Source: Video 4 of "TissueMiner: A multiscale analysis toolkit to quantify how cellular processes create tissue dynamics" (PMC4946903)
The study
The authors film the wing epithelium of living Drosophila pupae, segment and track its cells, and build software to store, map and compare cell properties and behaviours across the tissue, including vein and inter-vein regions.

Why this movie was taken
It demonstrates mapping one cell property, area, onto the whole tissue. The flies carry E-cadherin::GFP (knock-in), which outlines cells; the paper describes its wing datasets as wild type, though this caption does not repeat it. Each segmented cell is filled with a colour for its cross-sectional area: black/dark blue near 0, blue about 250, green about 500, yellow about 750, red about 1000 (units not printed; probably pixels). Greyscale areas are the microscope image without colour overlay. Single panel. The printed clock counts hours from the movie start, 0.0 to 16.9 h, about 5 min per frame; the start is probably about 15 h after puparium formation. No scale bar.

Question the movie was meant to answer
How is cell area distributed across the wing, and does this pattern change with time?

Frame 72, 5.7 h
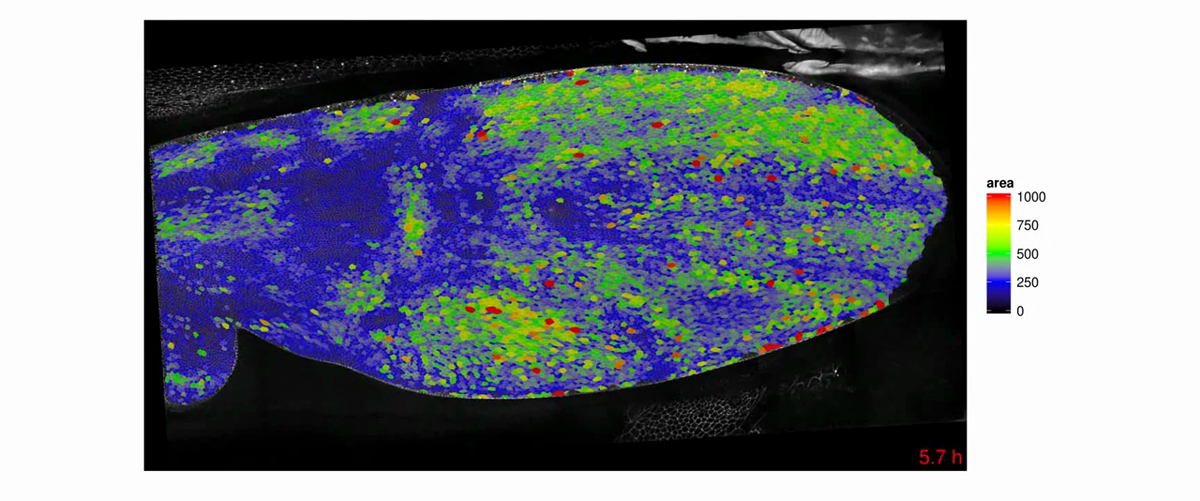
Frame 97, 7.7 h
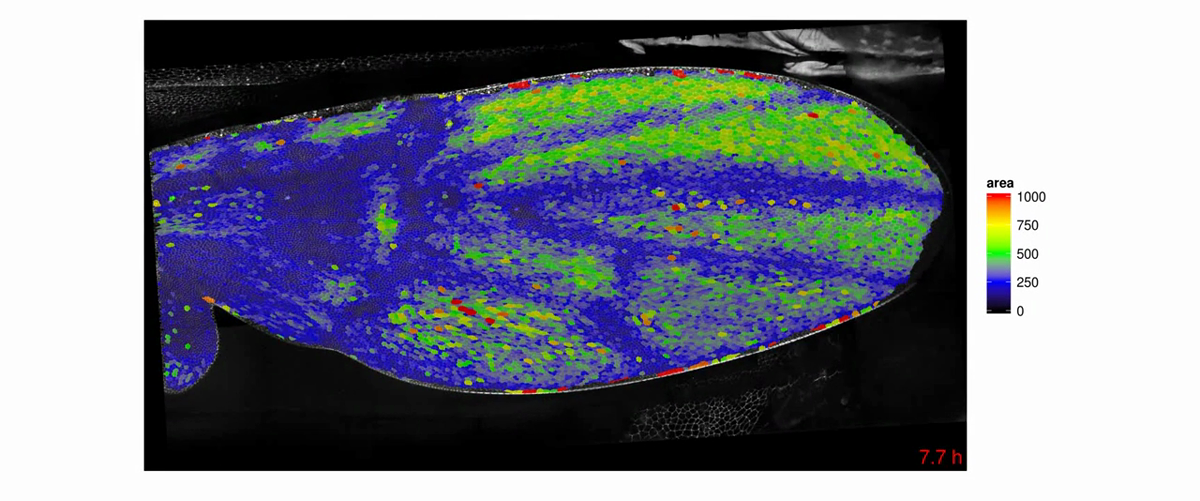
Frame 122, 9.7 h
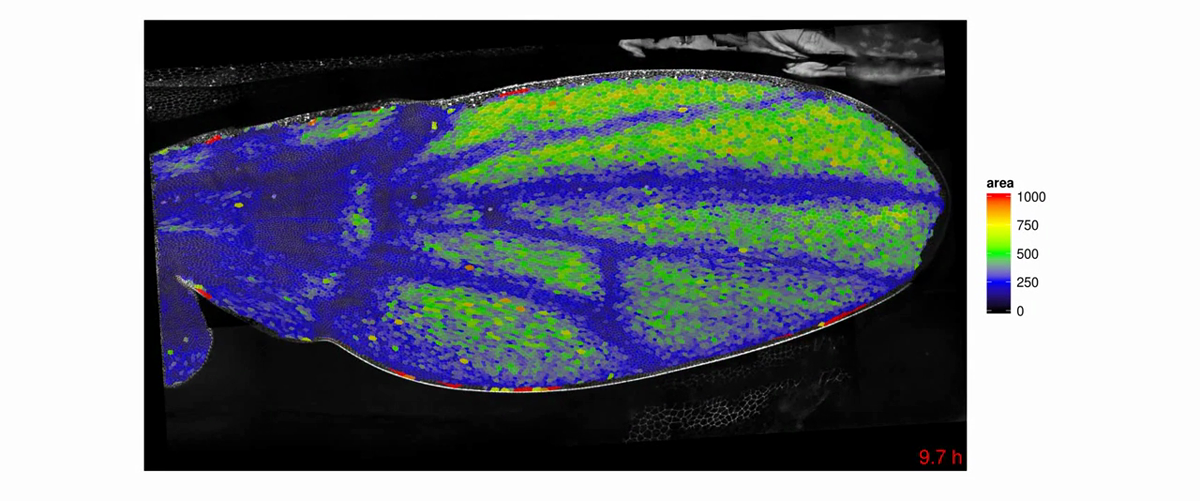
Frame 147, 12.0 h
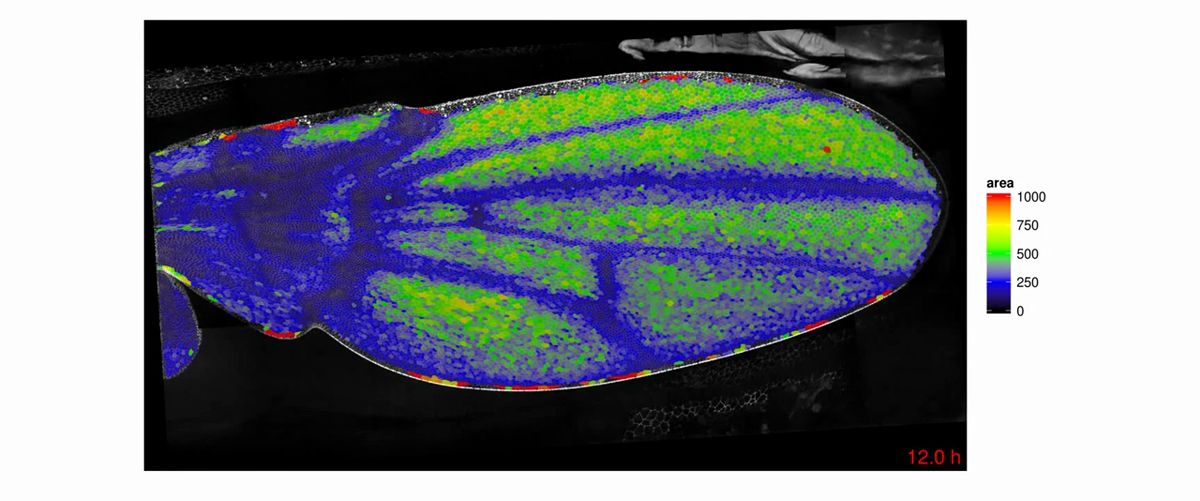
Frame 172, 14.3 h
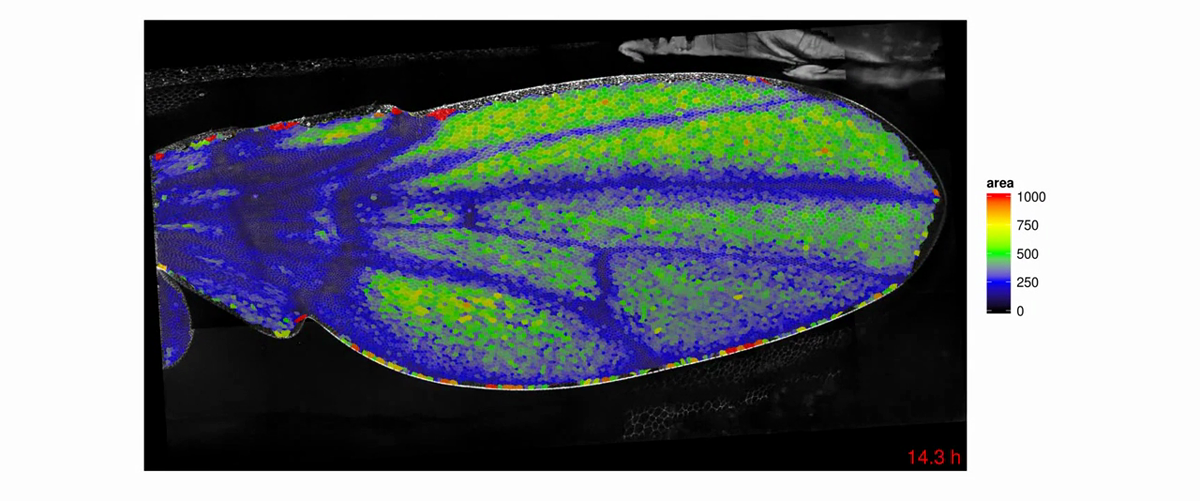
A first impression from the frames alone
Post-division intervein cells regain apical area while becoming rounder, although the blade is lengthening. The frames show intervein cells returning to about 500 while neighbouring vein streaks stay near or below 250, with few large mitotic-looking cells left. Earlier notes record that these cells become less elongated as they enlarge. Simple stretching along the wing would enlarge and elongate them. Inference: they may flatten on their own, be pulled wider by constricting veins, or widen through neighbour exchange. Which one drives the vein-intervein contrast is unresolved.

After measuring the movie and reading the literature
Fly wing cells enlarge again between shrinking veins
In this one movie, most patches of cells between the veins of a developing fly wing became larger and rounder after dividing while vein cells stayed small, a pattern the source paper already plots and explains in outline.

Between the veins, cells of the pupal wing blade shrink as they divide and stretch. The first reader saw them regain apical area and become rounder while the wing lengthens. In this one wing that holds for most patches: of 141 intervein patches, 103 gained area between frames 75 and 149, 133 became rounder and 98 did both. Only 9 of 56 vein patches gained.

The cause could not be tested. There is no cell height, no cut along a vein and no veinless wing here, and no second wing to decode.

I turned the colours into numbers and followed the same tissue on the grey images. Pooled intervein area rose from 368 to 414, then slipped to 383. L3-L4 and the region proximal to the posterior crossvein gained about 22% and 21%, but reached about 380, not 500. Distal L4-L5 was unclear, and the region behind L5 had no net gain by frame 149 because a late division round first made its cells smaller. After divisions had ended, only three of six regions clearly kept gaining. A check from raw cell spacing supported rounding but not the size of the area gain.

Rounding is clear in L3-L4, where elongation fell from 0.34 to 0.15. Proximal to the crossvein it lagged: by frame 109, 9 of 10 patches were larger but only 2 of 10 rounder.

Stretch along the wing alone fails for L3-L4, because it would elongate cells. That strip became both wider and longer. The paper states that intervein expansion compensates for vein compression and that neighbour exchange relaxes cell stretch. I did not measure exchange myself. The idea that narrowing veins pull these cells wider did poorly: where L3 and L4 narrowed more, cells gained less, and the L2-L3 gap widened in only 7 of 30 places although its cells enlarged in 28. Autonomous flattening remains possible but unseen. Earlier experiments show that weaker axial stress leaves smaller cells, which does not settle this rebound.

Figure 2 of the source already plots the rebound and rounding in three wings, and Figure 5-figure supplement 2 plots the area balance. I found no area curve for each intervein region. What is left is uneven timing between regions, in one wing: a modest refinement, not a new phenomenon. The next step would be to plot the paper's cell database by region and add cell height.

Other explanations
1. Intervein cells pulled wider by narrowing veins. For: L3-L4 gap widens as veins narrow (Spearman -0.65, but the two share edges, so this is partly built in). Against: columns with more L3+L4 narrowing had less cell area gain, not more (Spearman +0.37, p 0.04, neighbouring columns not independent); the L2-L3 gap widened in only 7 of 30 columns although its cells enlarged in 28; after f109 L4 width and vein cell area are flat while L3-L4 still gains 10%. As main driver 0.25.
2. Autonomous flattening. Untested: no height. Flattening with apical widening is known at 4-7 h APF (PMC6035286), not at this stage. As main driver 0.4.
3. Axial stretch alone. Against in L3-L4: it should raise elongation, which fell. It contributes in L1-L2, L2-L3 and pre-PCV, where affine AP stretch is below 1 at f149. As sole cause 0.03.
4. Artefact: mitotic cells, changed segmentation or drifting regions. Against: tracked material regions, gain without large values, tissue expansion, cell-tracked plots in the paper. For: raw-spacing check did not confirm size. Probability 0.05.
5. Second division round sets where and when regain appears (modifier). Post-L5 generation >=2 rises 0.12 to 0.55 while area falls 419 to 353, then recovers to 408; Figure 3B shows this late division. 0.8 for post-L5; it does not explain weak distal L4-L5 gain.
6. Dumpy attachment stripe between L3 and L4, where shear turns AP at about 21 hAPF: 0.4 for L3-L4 only; untested.

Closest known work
PMC4946903 (opened; source) is nearest: same wing series, pooled intervein area rebound, rounding, lengthening and vein compensation. Left as new: only region-by-region size and timing in one wing.
PMC4574473 (passages opened): same laboratory, whole blade; area, T1 and stress balance, smaller cells when attachment is weakened, AP shear between L3 and L4. No vein versus intervein cell area in passages read.
PMC6035286 (passages opened): flattening and apical widening at 4-7 h APF; much earlier stage.
PMC10897427 (passages opened): protrusion network in future intervein regions before 20 h; no area rebound in passages read.
PMC11058509 (opened; text returned ended in the Methods): apical relaxation before mitosis; earlier and pre-division.
PMC5711895 (passages opened): hexagonal packing at 30-34 h; no rebound in passages read.
PMC10843330, PMC8572004: search abstracts only.

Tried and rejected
Colour matching without overlay transparency left most cells undecoded; fixed by fitting opacity, about 0.7 for Video 4 and 0.5 for Video 5. Affine vein area in a check rose (1.12 at f149), opposite to the paper's mask (25457 to 21900 px, -14%); smoothed flow blurs narrow veins, so I used the mask, and intervein affine areas share some of this bias. The raw power spectrum did not confirm area size and its script stopped before f201. The L2-L3 vein correlation returned no value. The L2-L3 interval for f109-149 has its upper limit at the point estimate, because small patches were left out of resampling; I read it only as no clear gain. A brief synchronous elongation dip near f101 looks like a frame artefact. Earlier wording that veins narrow throughout was wrong (L4 is flat after f109) and is withdrawn; vein pulling was lowered from 0.45 to 0.25. Single-cell tracking was not attempted.

